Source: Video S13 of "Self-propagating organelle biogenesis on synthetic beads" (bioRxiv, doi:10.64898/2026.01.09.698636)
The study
The authors inject synthetic beads into living early Drosophila embryos, where nuclei and centrosomes go through rapid, near-synchronous cycles in a shared cytoplasm. Each bead is coated to capture one chosen centrosome assembly protein, and the authors film how the beads behave compared with the embryo's own centrosomes.

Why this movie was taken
It belongs to a series testing core centriole proteins one at a time; here the protein is Ana1 (human Cep295). Streptavidin beads (1 µm) carrying anti-GFP Nanobodies were injected into an embryo expressing GFP-Ana1 from the ubiquitin promoter (green; captured by the beads) and Jupiter-mCherry, a microtubule marker (magenta, labelled MTs). A magnet pulled the beads to the embryo cortex for imaging. Single panel, spinning-disk confocal; the methods describe maximum-intensity projections of z-stacks. A black asterisk marks one bead near the centre of the view. The clock (min:s) runs from 00:00, about 15-30 min after injection, to 24:30, about 30 s per frame (inferred from the frame count). Scale bar 5 µm.

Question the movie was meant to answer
How do beads carrying Ana1, and the microtubules near them, behave over time as the embryo cycles?

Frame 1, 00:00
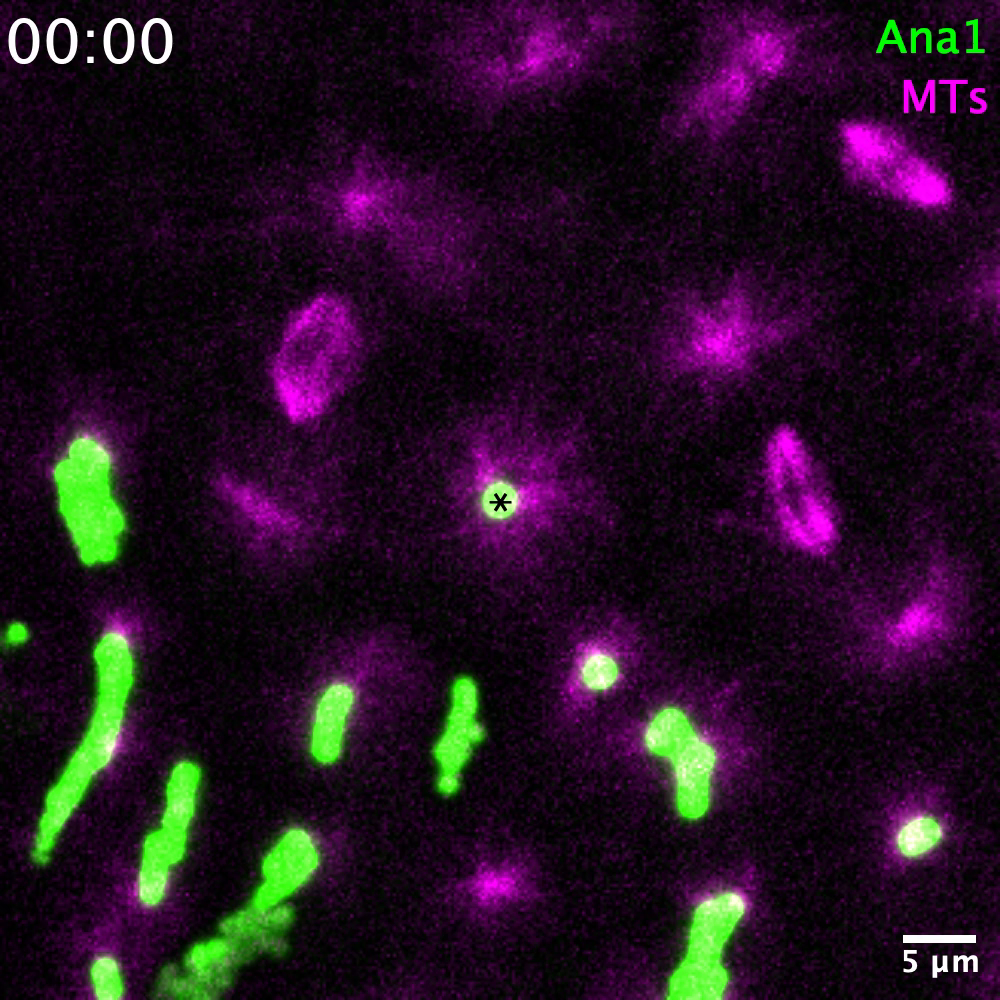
In the syncytial fly embryo, nuclei divide in a shared cytoplasm, each spindle normally organised by two centrosomes. At a centrosome's core, centrioles recruit pericentriolar material that nucleates microtubules, and this material grows and shrinks with the Cdk/Polo-driven cell cycle. From other work, Ana1/Cep295 helps a new centriole mature into a centrosome: it helps recruit Asl and Polo, and so promotes mitotic assembly of the Spd-2/Cnn scaffold [PMC8325959]. The beads ask whether concentrated Ana1, away from a centriole, can start this pathway and follow the embryo's cycle.

The embryo appears to be finishing mitosis. Jupiter marks short, partly hollow bundles lying between broad, splayed asters, the arrangement of telophase central spindles between the poles of separating daughter nuclei.

The beads have already captured abundant GFP-Ana1, and some already organise microtubules: the asterisked bead carries a radial aster though no spindle adjoins it. Activity is uneven. Many beads are clumped into chains, with microtubules concentrated at one end or in patches, while a chain below the asterisked bead has almost none despite strong Ana1. Ana1 capture alone therefore does not predict microtubule output, although the saturated Ana1 display could hide differences in amount. This frame cannot distinguish nucleation by the bead from capture of microtubules or of an embryonic centrosome.

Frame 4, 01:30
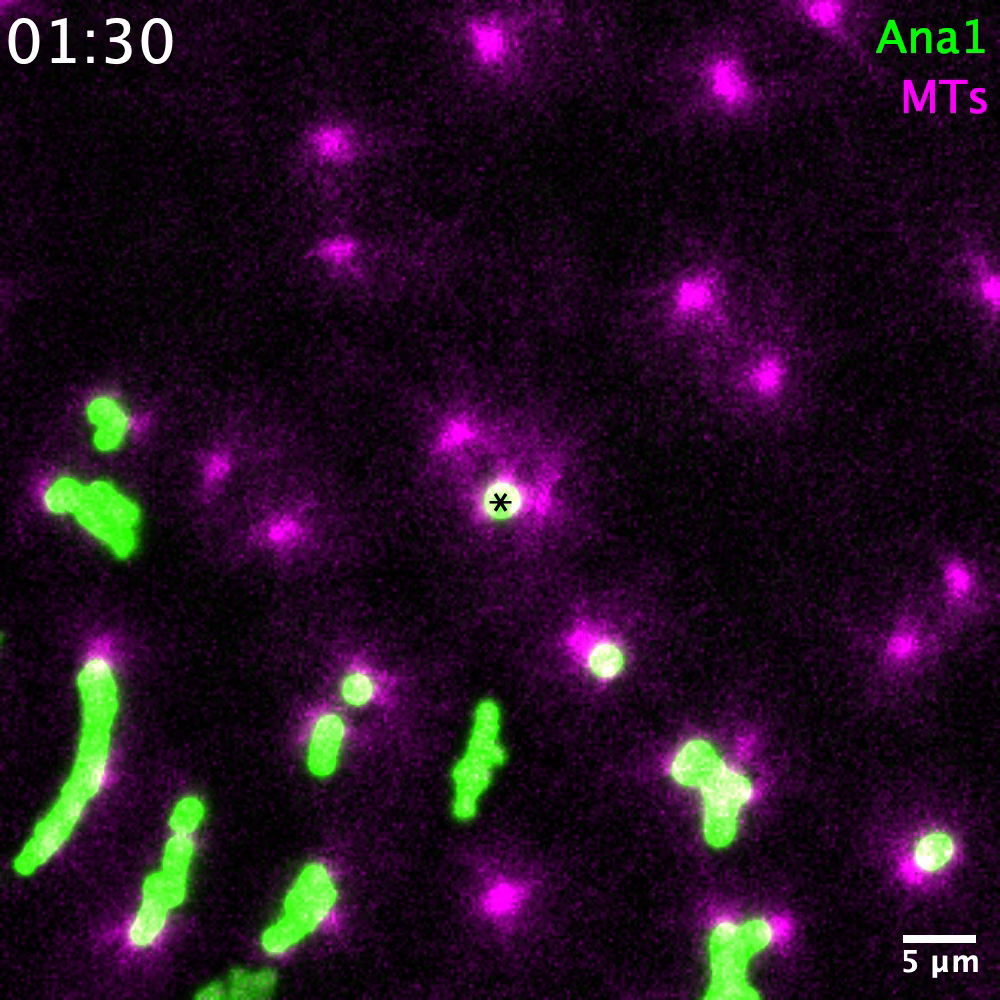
The embryo completes mitotic exit and its centrosomes separate for the next cycle. The telophase central spindles, midway between pairs of asters, fade by 00:30 and are gone by 01:00, presumably as falling Cdk activity lets midzone microtubules disassemble. Over the same minute, several polar asters resolve into paired, compact foci, which spread to roughly 7 µm apart, so most of those asters belonged to daughter nuclei.

Ana1 beads change in step. Microtubules on several sharpen into compact foci, and two clusters divide: a short chain releases one bead by 01:00, and the large cluster at the edge parts by 01:30. Motors acting on bead-attached microtubules may push them apart, as with centrosomes; the microtubule-poor chain merely drifts, intact. The asterisked bead now has foci on opposite sides, spaced like the embryo's own pairs; both condense out of the aster the bead already carried, with no aster seen arriving, but a centrosome captured before the movie remains possible.

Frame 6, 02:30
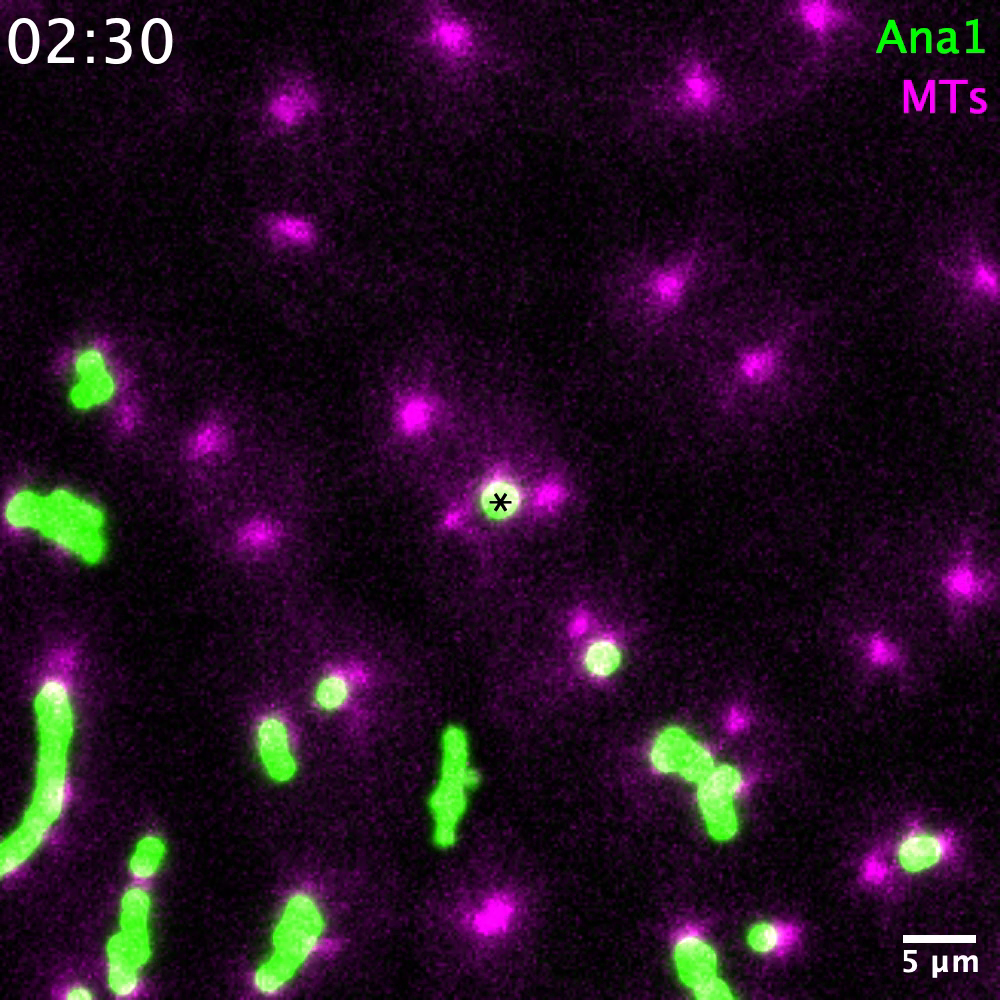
The embryo's centrosome pairs keep separating in early interphase, from about 6-7 to 7-9 µm apart, as they move around daughter nuclei ready to form the next spindles.

Ana1 beads now do something similar: compact microtubule foci move off their surfaces. Near three beads or clusters away from the asterisk, a focus close to the surface at 01:30 sits visibly apart by 02:30. Two more clusters have each released a bead or bead group by 02:00, with microtubules in one gap, consistent with microtubule-based pushing. The microtubule-poor chain still only drifts.

At the asterisked bead, one focus has moved about 8 µm away while another stays close. A small third focus has emerged on the opposite side, more than one captured centrosome pair would supply. The beads may be shedding pieces of microtubule-nucleating scaffold, or even new centrosomes. No Ana1 is visible in these foci, but the embryo's own centrosomes show none either at this display, so centrioles cannot be excluded.

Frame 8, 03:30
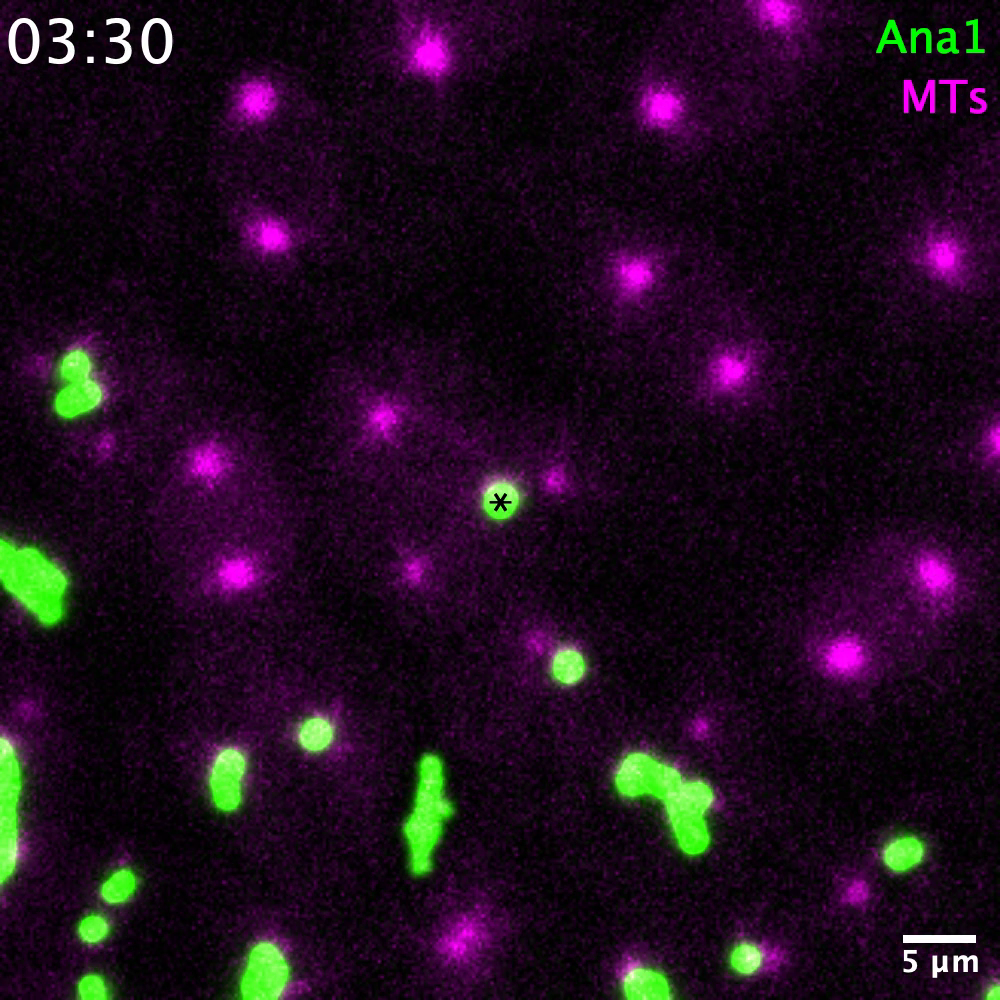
The embryo's own centrosomes recover microtubule strength after a dip, while Ana1 beads keep losing theirs. The centrosome pairs keep spreading around daughter nuclei, now about 8-9.5 µm apart. Most dim at 03:00, then become brighter, rounder foci by 03:30, probably as pericentriolar material rebuilds for the next mitosis. The beads and their detached foci mostly fade instead. Perhaps the foci carry scaffold that cannot be maintained without a centriole, or the beads lag in regrowing theirs.

The asterisked bead keeps only a faint microtubule rim. Its small third focus moves from about 3.5 to 7.5 µm away. It also separates steadily from the far focus, by roughly 7.5 to 10.5 µm, so those two could instead be an embryonic pair around a nucleus, which weakens my earlier case for shedding.

The lower chain splits again, releasing a bead at 03:00; microtubules bridged its earlier gap, but little is visible now. The microtubule-poor chain stays intact.

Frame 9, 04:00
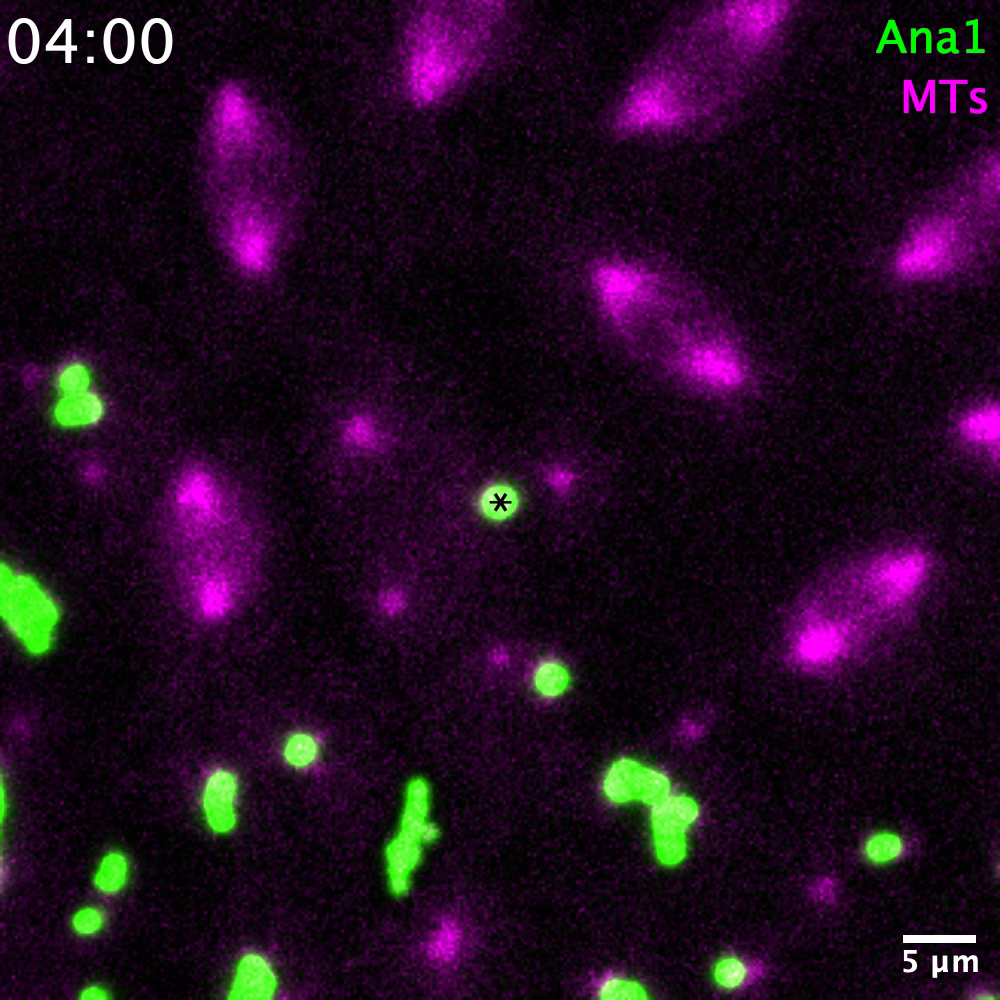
The embryo enters mitosis. Within 30 s the nuclear envelopes appear to have opened at the poles or broken down, because Jupiter, only a haze between some centrosome pairs before, now strongly fills these nuclear regions, and early spindles join each pair. The pole asters become stronger and taper toward the spindle. Rising Cdk1 and Polo activity probably drives this, with chromatin-dependent (Ran) nucleation adding microtubules inside.

Ana1 beads and their detached foci do not share this burst: most beads keep only faint microtubule rims, and the foci stay weak. Some foci still move outward; one goes from about 2.7 to 3.8 µm from its bead.

The far and third foci near the asterisked bead reach about 12 µm apart with no spindle between them. This counts against my suggestion that they flank a nucleus. They may be bead-derived or nucleus-free embryonic centrosomes; without chromatin, neither would readily build a spindle. Their dimness suggests that mitotic entry alone has not yet restored strong microtubule nucleation away from nuclei.

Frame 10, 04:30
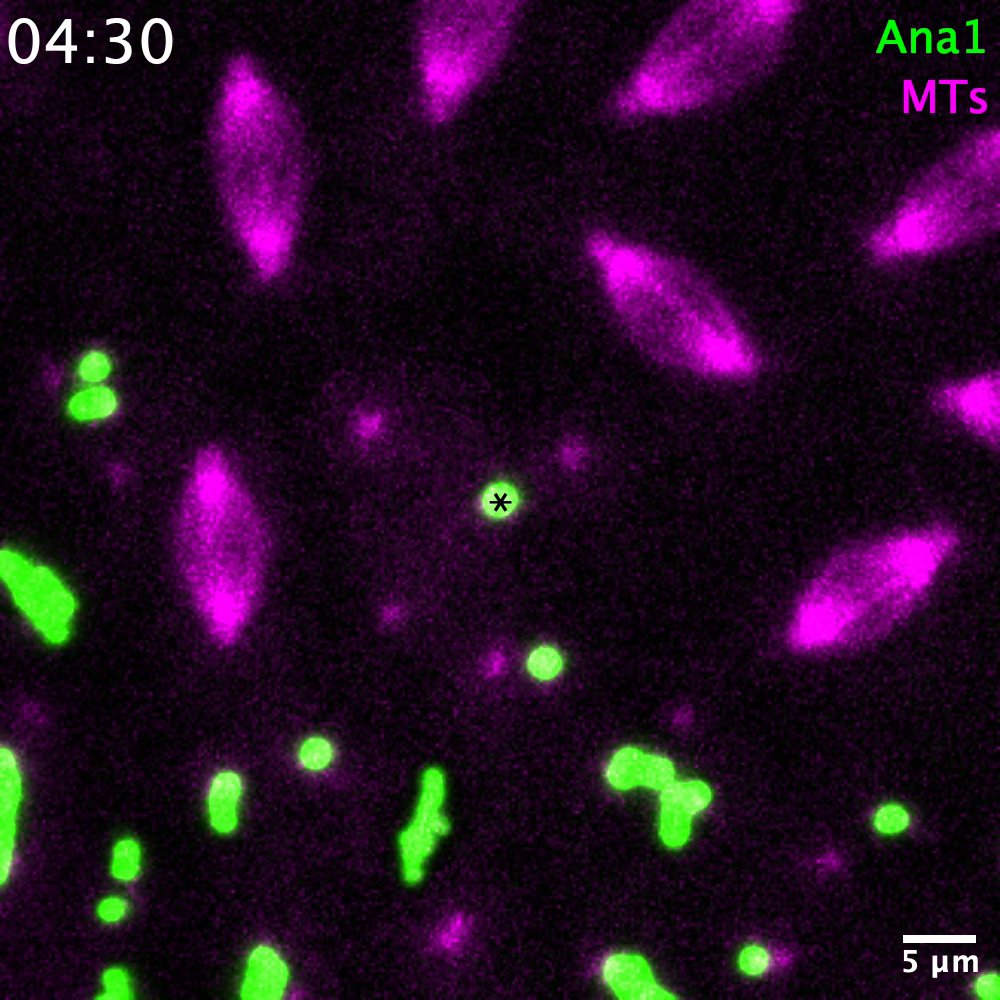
The embryo's spindles mature, probably through prometaphase toward metaphase. In 30 s the hazy, rounded early spindles sharpen into dense, tapered spindles, with Jupiter signal now running from pole to pole. The pole foci of the two spindles on the left move apart by about 1.5-2 µm; others lengthen less. Kinesin-5 sliding and added chromatin-dependent and augmin-dependent microtubules probably drive this. Darker patches inside some spindles may be chromosomes excluding microtubules.

Ana1 beads still do not join in. Most keep a faint microtubule rim or none, and the far and third foci near the asterisked bead dim further. A short lag behind the embryo's centrosomes now looks less likely, although a longer one remains possible. Ana1 stays strong on the beads, so gross loss of Ana1 does not explain their weakness.

Separation continues nonetheless: the asterisked bead's nearest focus moves from about 4.5 to 6 µm away, and one bead in the left cluster parts slightly from its neighbours. With so few microtubules visible, weak pushing and cytoplasmic flow are hard to tell apart.

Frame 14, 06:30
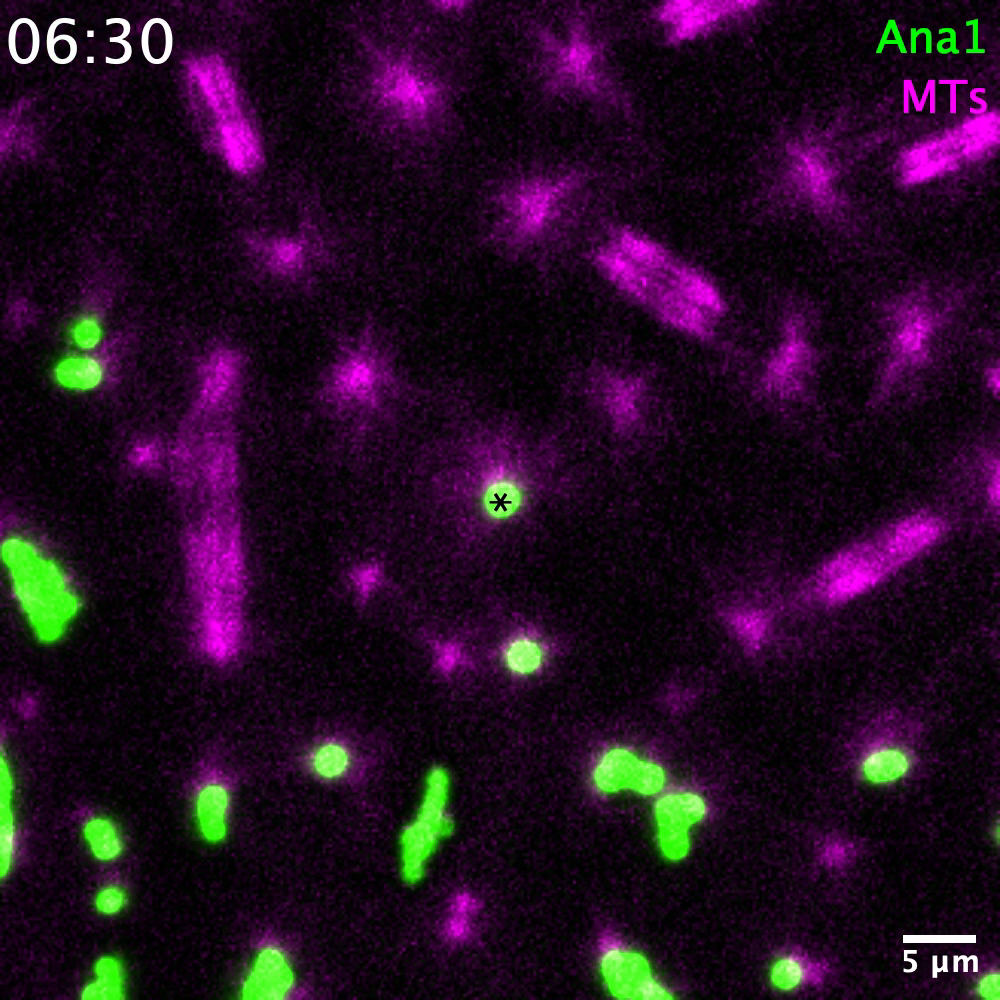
The embryo goes from metaphase through anaphase to telophase. Spindles lengthen by about 2-3 µm up to 05:30, then faster: the one beyond the asterisked bead gains another 3 µm in the next 30 s. By 06:30 most have resolved into shorter central-spindle bundles midway between splayed polar asters, probably as Cdk1 falls; the spindle to the left remains continuous, perhaps slightly delayed.

The beads and foci now respond too. By 06:30 the asterisked bead has regained a hazy, lopsided aster, and other beads gain caps or halos; the microtubule-poor chain stays bare. The bead's far and nearest foci brighten by 06:00, then splay like polar asters, the nearest now about 11 µm away. One focus lower down becomes double-lobed, perhaps a splitting centrosome.

Bead microtubules were also strong from the previous mitotic exit into early interphase, and had weakened before spindles formed. They therefore appear cell-cycle-regulated, rising again at exit rather than simply failing to recover. Falling Cdk1 may favour astral growth, or dismantling spindles may free tubulin.

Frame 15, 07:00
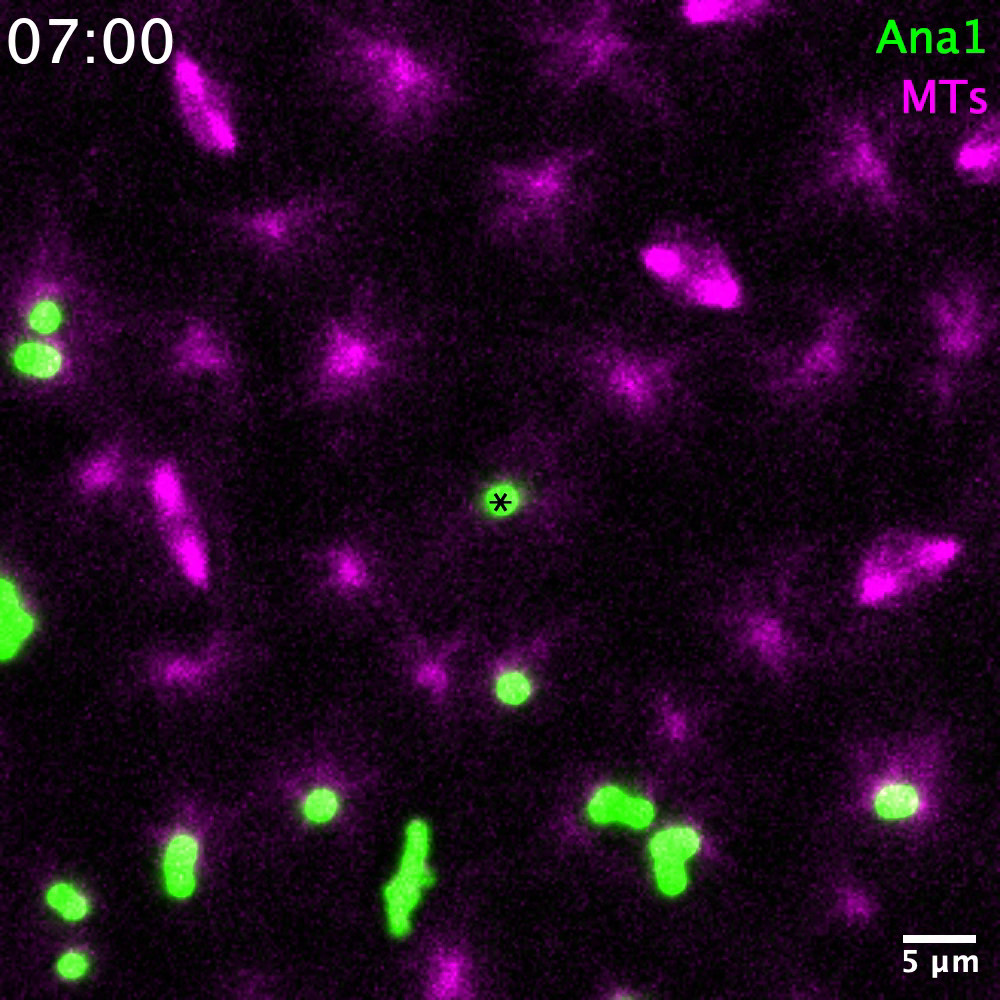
The embryo is in telophase, and its central spindles shorten and thicken at both ends as daughter nuclei separate. Three shrink from roughly 9-10 to 7 µm, with Jupiter concentrated at the ends and depleted between. The delayed spindle on the left has caught up, breaking from a continuous 21 µm structure into a thin-waisted bundle midway between two asters. This closely matches the opening frame, supporting its telophase reading and a cycle of about 7 min. The polar asters loosen into broad, irregular arrays, none clearly split yet.

The Ana1 beads diverge. Several keep or widen hazy halos, most clearly the right-hand bead, but the asterisked bead has already lost its aster, retaining a faint rim at a phase when it previously carried a strong one. Its output is therefore not fixed by cycle phase alone; its scaffold or local tubulin supply may differ.

The whole cortex spreads: asters, bundles and beads on every side move outward from the asterisked bead, mostly by 1-4 µm, and the bare chain moves as far as any. A field-wide push from the expanding telophase asters, or cortical flow, explains this better than pushing by each bead's own microtubules.

